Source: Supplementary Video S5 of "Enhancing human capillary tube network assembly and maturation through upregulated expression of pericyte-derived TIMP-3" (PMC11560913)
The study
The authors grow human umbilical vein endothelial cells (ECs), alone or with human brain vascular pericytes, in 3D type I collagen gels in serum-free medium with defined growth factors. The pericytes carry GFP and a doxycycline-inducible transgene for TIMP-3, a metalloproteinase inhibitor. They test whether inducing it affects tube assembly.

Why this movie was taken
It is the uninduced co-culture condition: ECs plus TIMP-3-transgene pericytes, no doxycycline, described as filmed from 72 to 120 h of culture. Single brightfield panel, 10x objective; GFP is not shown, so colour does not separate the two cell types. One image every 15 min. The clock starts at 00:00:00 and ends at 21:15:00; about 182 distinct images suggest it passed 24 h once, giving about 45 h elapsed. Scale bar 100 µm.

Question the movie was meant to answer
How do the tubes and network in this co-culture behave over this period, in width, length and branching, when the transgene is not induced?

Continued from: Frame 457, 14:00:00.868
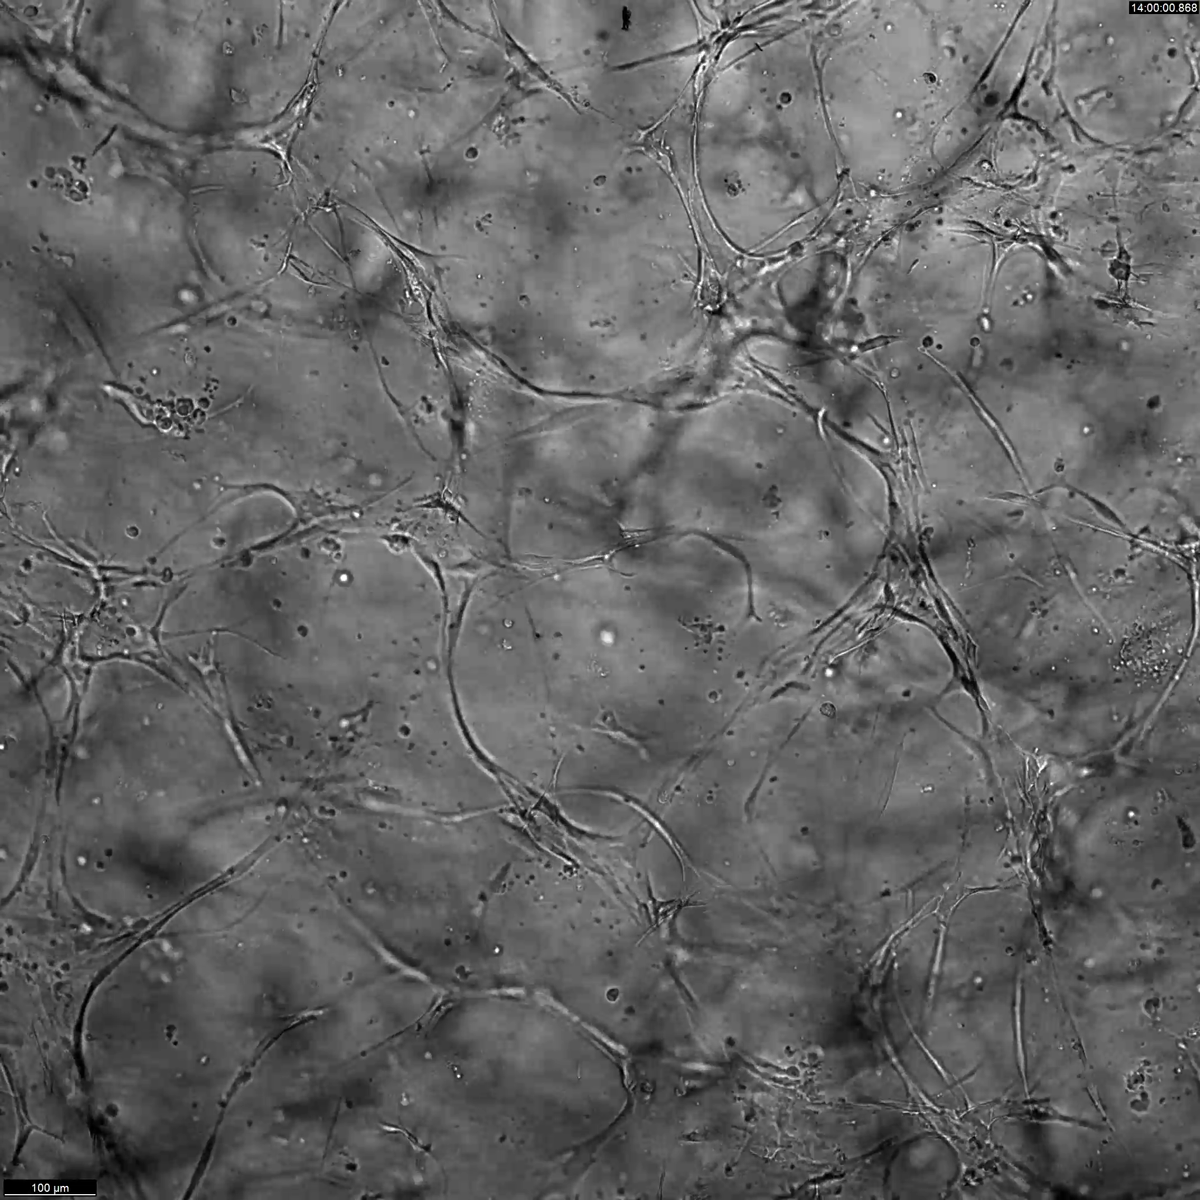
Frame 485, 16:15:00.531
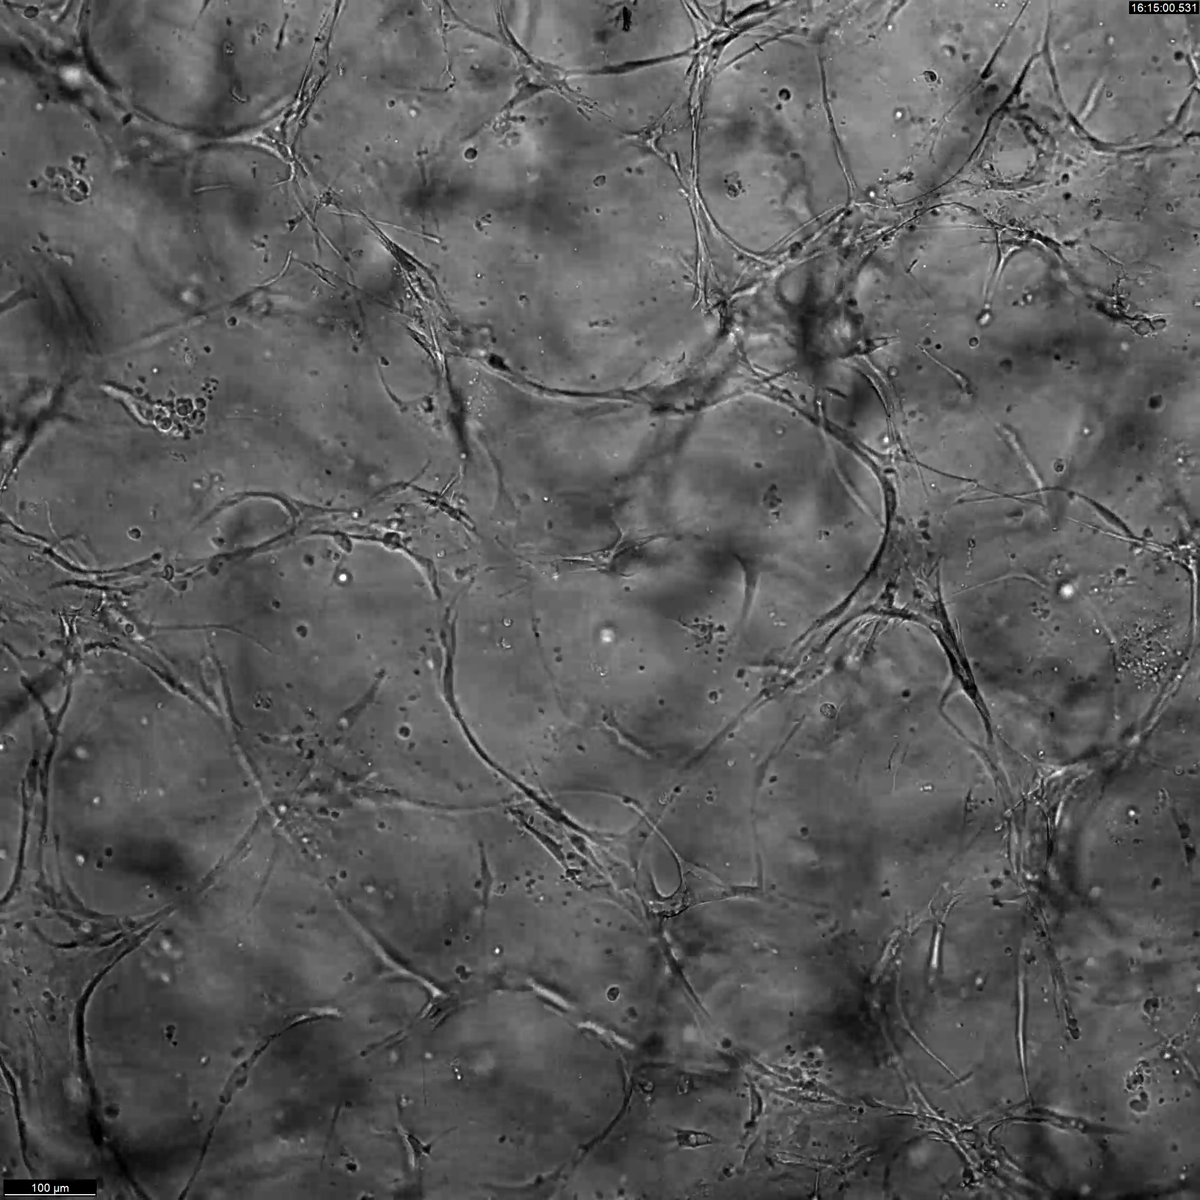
The network sheds slack branches and pulls its main routes into smoother, more continuous lines. The right-hand bundle's loose strands resolve into one curved cord running from the hub toward the lower network, mostly after about 15:00, while a gap opens between it and the strand beside it. Contractile cells probably draw together along the loaded path and release the weaker side. The often-broken link below the bundle can be followed again, and a thin bridge from the bundle joins the cord on its right by about 15:00.

Meanwhile, the long diagonal cord right of the bundle breaks up by about 14:45, leaving short, blunt pieces. The central free cord's arch also disappears, leaving its hooked tip isolated, so the extension I described was not durable, though it may have left focus. At the hub, the rounded foot becomes tapered and spreads onto the tube, which argues against the dying cell I suggested. There is no general widening, and lumens remain unproven.

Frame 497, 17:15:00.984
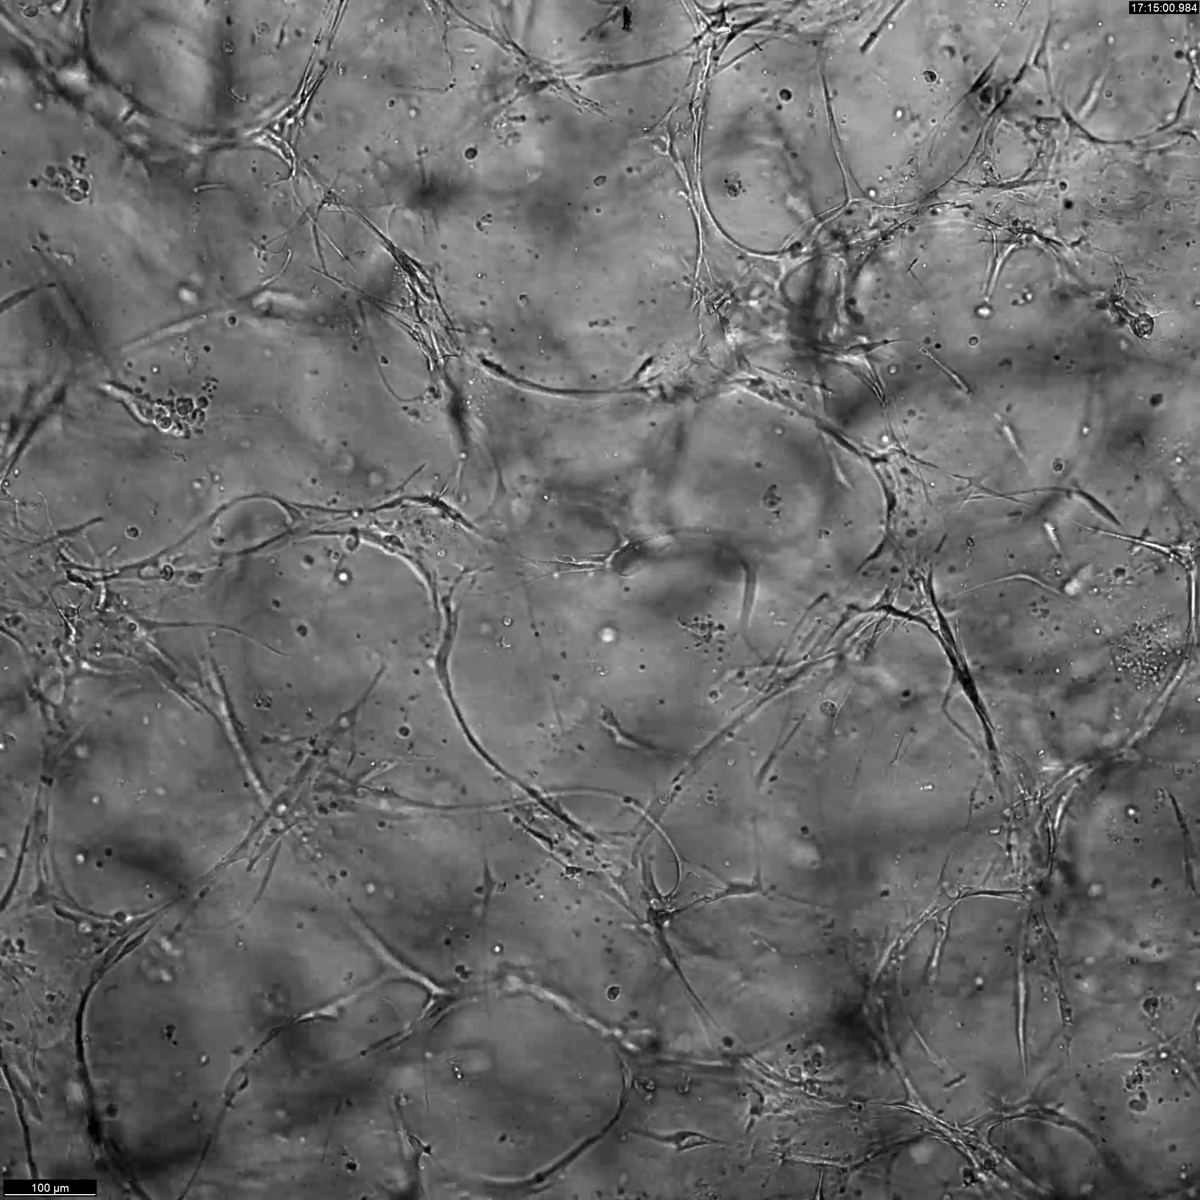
The network gives up one of its most loaded routes within about half an hour. The right-hand bundle, which I described as drawn into one continuous path, thins by about 16:45 and then parts just above the lower arch, leaving a tapered stub by 17:00. The arch below stays dark and compact along its right leg and the cord running to the lower network stays traceable, so this looks more like local failure of adhesion under contractile pull than general regression. The cord to the right also separates into spindle-shaped pieces.

In the lower left, the blind cord reaches the neighbouring Y-junction, while a stretched cell cluster nearby holds a sturdier link to the lower-left tube. Farther right, a bridge joins the lower-right strands. These gains probably reflect protrusion and adhesion, by endothelial cells or pericytes.

The central cord's arch is traceable again, so its earlier loss was probably a focus effect. Tubes remain slender, with lumens unproven.

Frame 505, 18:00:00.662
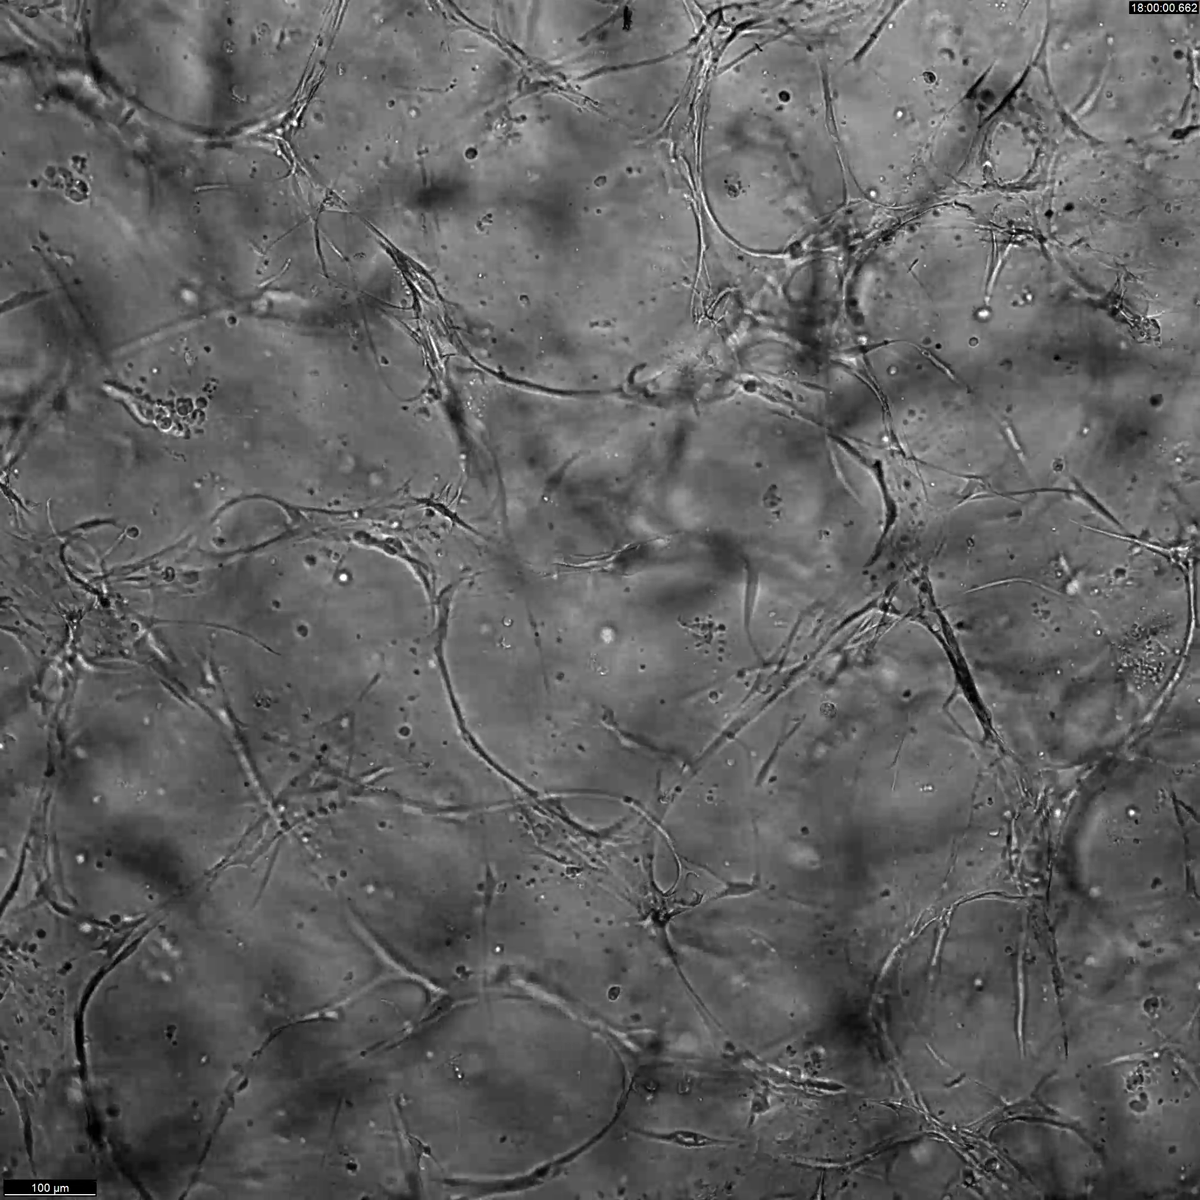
The endothelial network answers the loss of its loaded route with repair at the margins, while the break itself stays open. The right-hand bundle still ends in a dark, tapered stub above the lower arch. The arch loses its sharp crown, and its left leg now runs as a straighter set of strands toward the stub. Its cells are probably pulling into a new line of tension, and the gap narrows without a secure join.

To the right of the bundle, the scattered spindle cells I described as separating begin to relink. By 17:45 thin strands beside the stub form a more continuous cord, and by 18:00 curved processes tie two neighbouring spindles to it. In the central collagen, the hooked cord's tip reaches down roughly 30–40 µm to the strands of the left leg, and a small cell nearby stretches to that same leg. Protrusion followed by adhesion probably explains these contacts, though pericytes or focus could contribute. Tubes remain slender.

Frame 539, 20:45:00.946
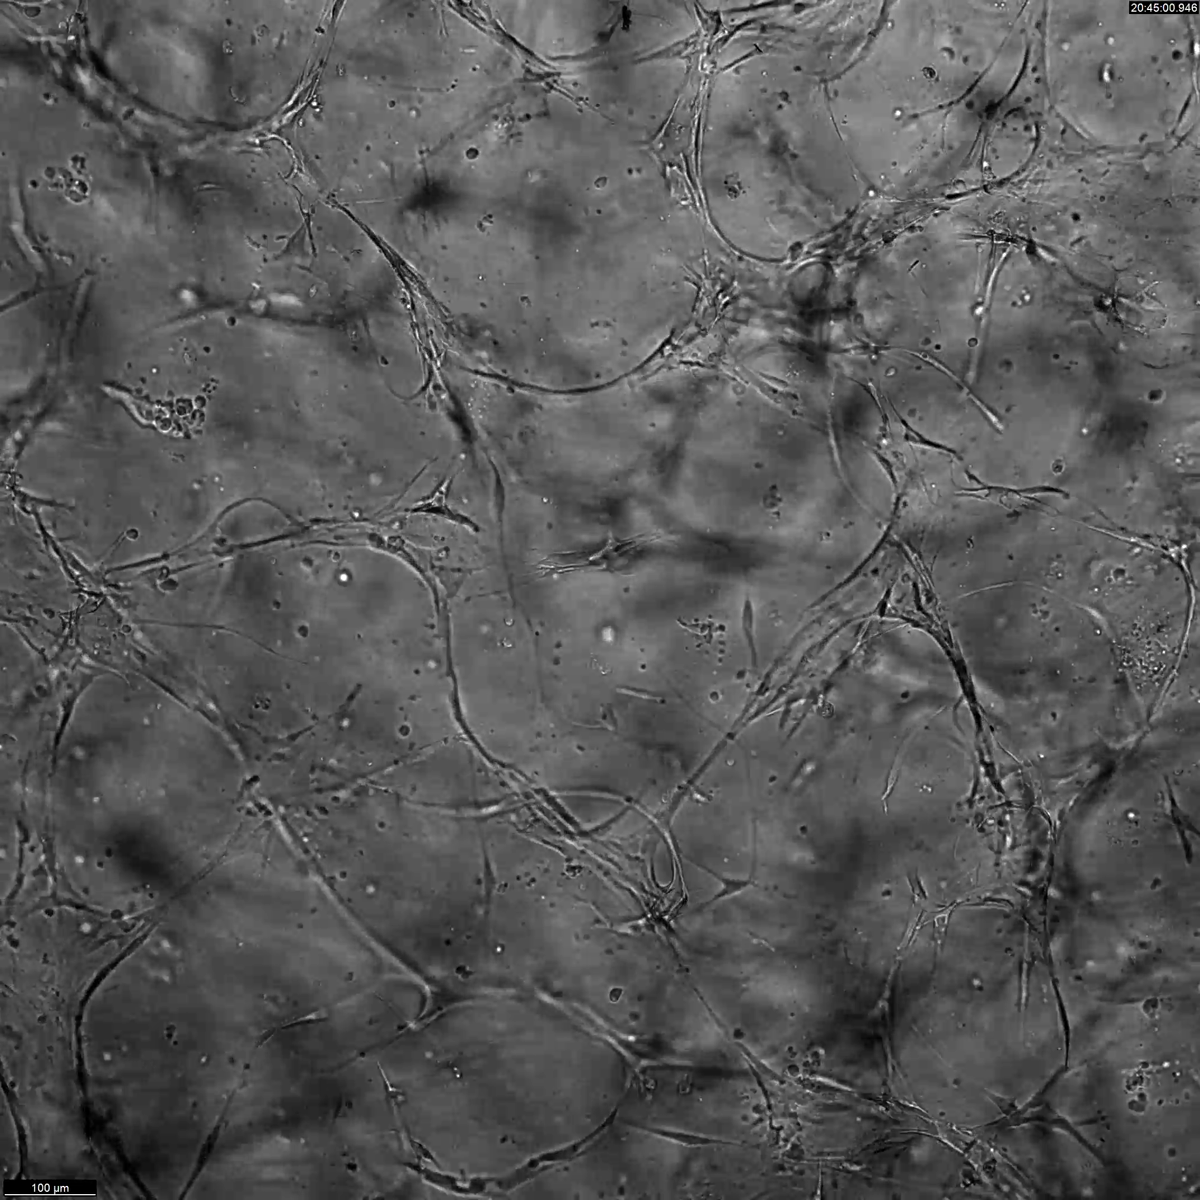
The network closes the break it had left open: the right-hand bundle's stub meets the left-leg strands by about 18:30–19:00, and by 20:45 they form one smooth curve to the lower network. Cells probably re-adhered along the shared line of tension, while the lower arch remains a separate limb.

The same drawing-together occurs below the upper central hub, where the ragged web at the end of the long arched tube narrows between about 19:15 and 20:45 into a clean arc rising to a spiky cluster. That cluster's leg to the hub meanwhile thins and nearly parts, so load may be shifting. Just right of the hub, a short process and a spindle left over from the broken diagonal cord join after about 20:00 into a smooth blind cord. Nearby, a blind tube hanging from the upper-right cluster lengthens by roughly 50 µm in that time, or comes into focus. In the lower left, a straight tube now links the diagonal cord to the Y-junction, while that junction's older left arm fades.

The hooked central cord shrinks to an isolated spindle, so its contact with the left leg did not last, although focus may contribute. Main paths gain continuity without general widening; lumens remain unproven.

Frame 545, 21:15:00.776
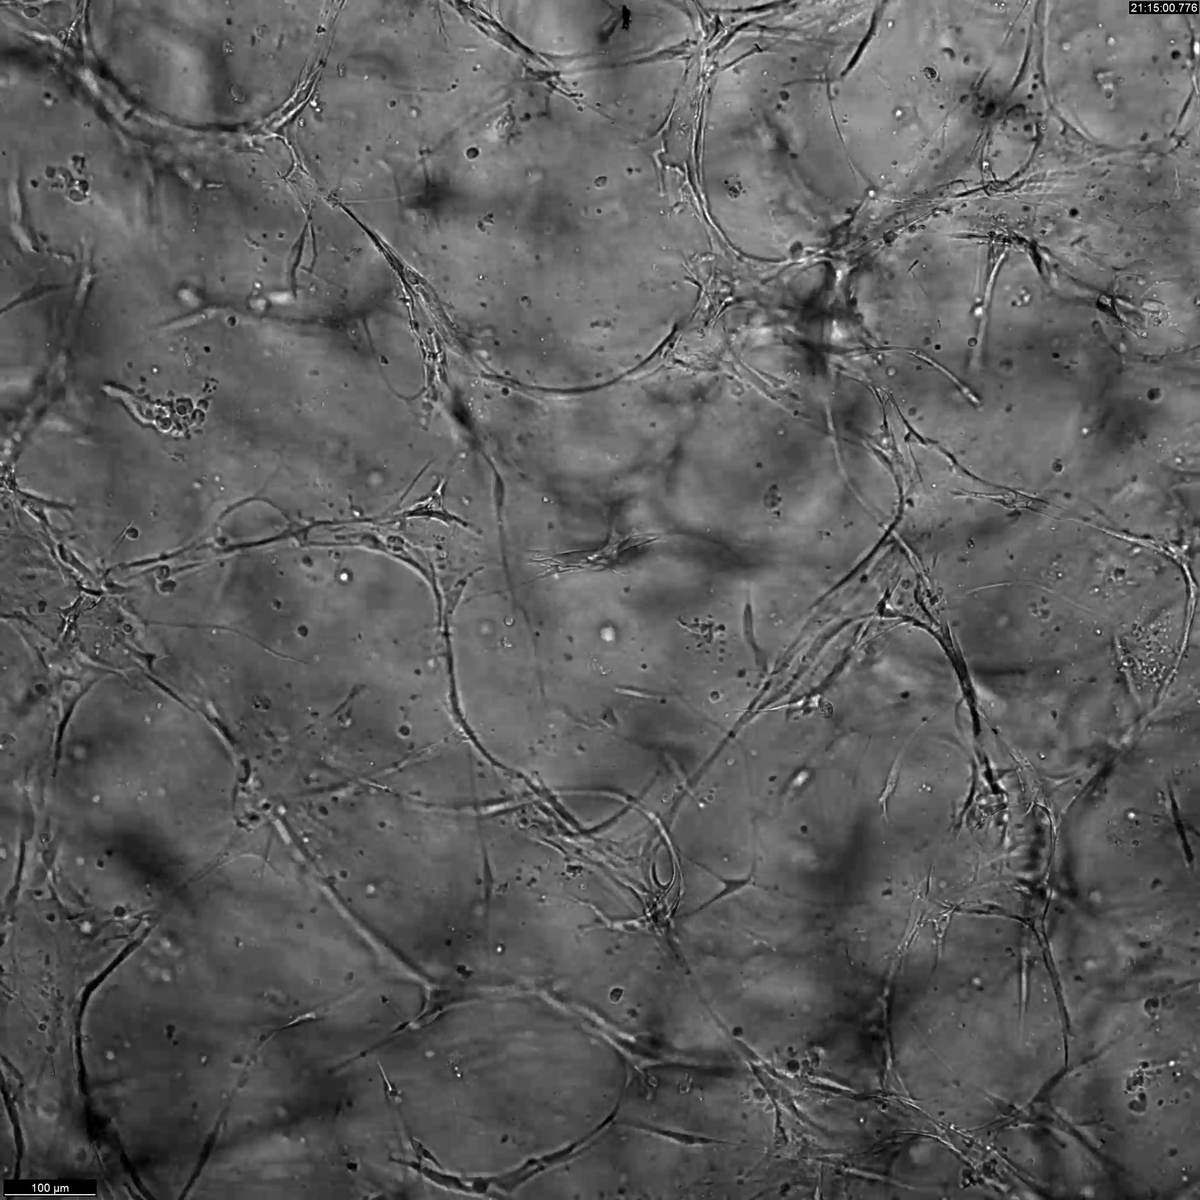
The network ends the movie still remodelling: over this half hour it repairs one route while cells at free ends keep moving. To the right of the bundle, the spindle-shaped cells left apart when that cord broke line up again. By 21:15 they form a thin, nearly continuous cord to the right-hand junction, probably because protruding cells re-adhere along a shared line of tension. The blind cord just below the hub pulls back roughly 30 µm, while a small branch of the upper-left tube extends downward. Either cell type could do this. The repaired bundle still runs as a smooth curve to the lower network. The lower-left diagonal tube looks kinked and interrupted, through slackening or a focus change.

Across about 45 h, this uninduced culture remains a connected, slender network, sustained by repeated branch loss and repair without general widening. This movie alone cannot show what TIMP-3 contributes, or confirm open lumens.

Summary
Human endothelial cells and pericytes maintain a capillary-like network in collagen by continually making and breaking connections. Protrusion, adhesion and contraction probably drive this, with proteolysis clearing paths through the matrix. The network was already connected at the start, about 72 h of culture. Over the first 6 h it gained, lost and moved links. It changed at a nearly steady hourly pace from then on, perhaps slightly slower in the last hours. By 12:00 an arch had formed under the upper hub, and a new sprout contact had formed and failed. By 23:30 cords had joined into smoother paths, some of which loosened around midnight.

On day 2 (after the clock passed 24 h), a process from a cell cluster met a waiting cord to make a new central path (07:00), and ragged links drew into cords within about an hour (08:15). A paired-wall lower central tube was lost between 10:15 and 13:00, and the loaded right-hand bundle parted by 17:00 and reconnected between 18:30 and 20:45. At 21:15, after about 45 h, the network was still connected, with smooth arcs alongside free ends. Some apparent breaks and repairs were probably focus changes.

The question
The movie answers this partly. For width, paired walls lie about 10–20 µm apart in the first frame, and the later tubes measured are no wider; brief pale gaps did not become sustained widening. This fits the narrow tubes reported when pericytes are present, whereas endothelial tubes alone widen and shorten (PMC9441561), but that comparison is not in this movie. For length, individual segments lengthen and retract, while a rough trace of all in-focus structure stays near 12–14.5 mm and ends close to where it began, so there is no clear net trend; debris and depth limit this estimate. For branching, connections turn over throughout, as the 12:00, midnight and day 2 14:00 frames show, and the network neither collapses nor simply expands. Lumens, pericyte positions and the effect of TIMP-3 cannot be judged without markers and the induced comparison.

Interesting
First, the link below the right-hand bundle broke and re-formed repeatedly along a similar route. Cells may be reusing collagen tunnels: in related cultures tubes can remodel inside existing tunnels without MT1-MMP (PMC9441561). Reuse of empty basement-membrane sleeves is less certain, since long-abandoned sleeves in cornea were not reused (PMC6863948). Confidence is low to moderate, because focus explains some cycles. Confocal stacks with collagen IV staining, plus laser cutting of a branch, would test it.

Second, some small particles stay within a few micrometres of their place for 45 h while nearby cords shift by tens of micrometres. Cells may therefore move through cleared spaces rather than drag the whole gel. Confidence is moderate, since only particles that stayed recognisable could be followed, and some may lie outside the gel or at other depths. Embedded beads, collagen reflection imaging and an MT1-MMP inhibitor would test it.

Third, the tube below the upper hub lost its kink when a side branch detached (15:00), and ragged webs became taut cords on day 2. Tension may help select which branches survive. Confidence is moderate for tension and low for selection. Recoil after laser cutting, and branch survival under myosin inhibition, would separate them.

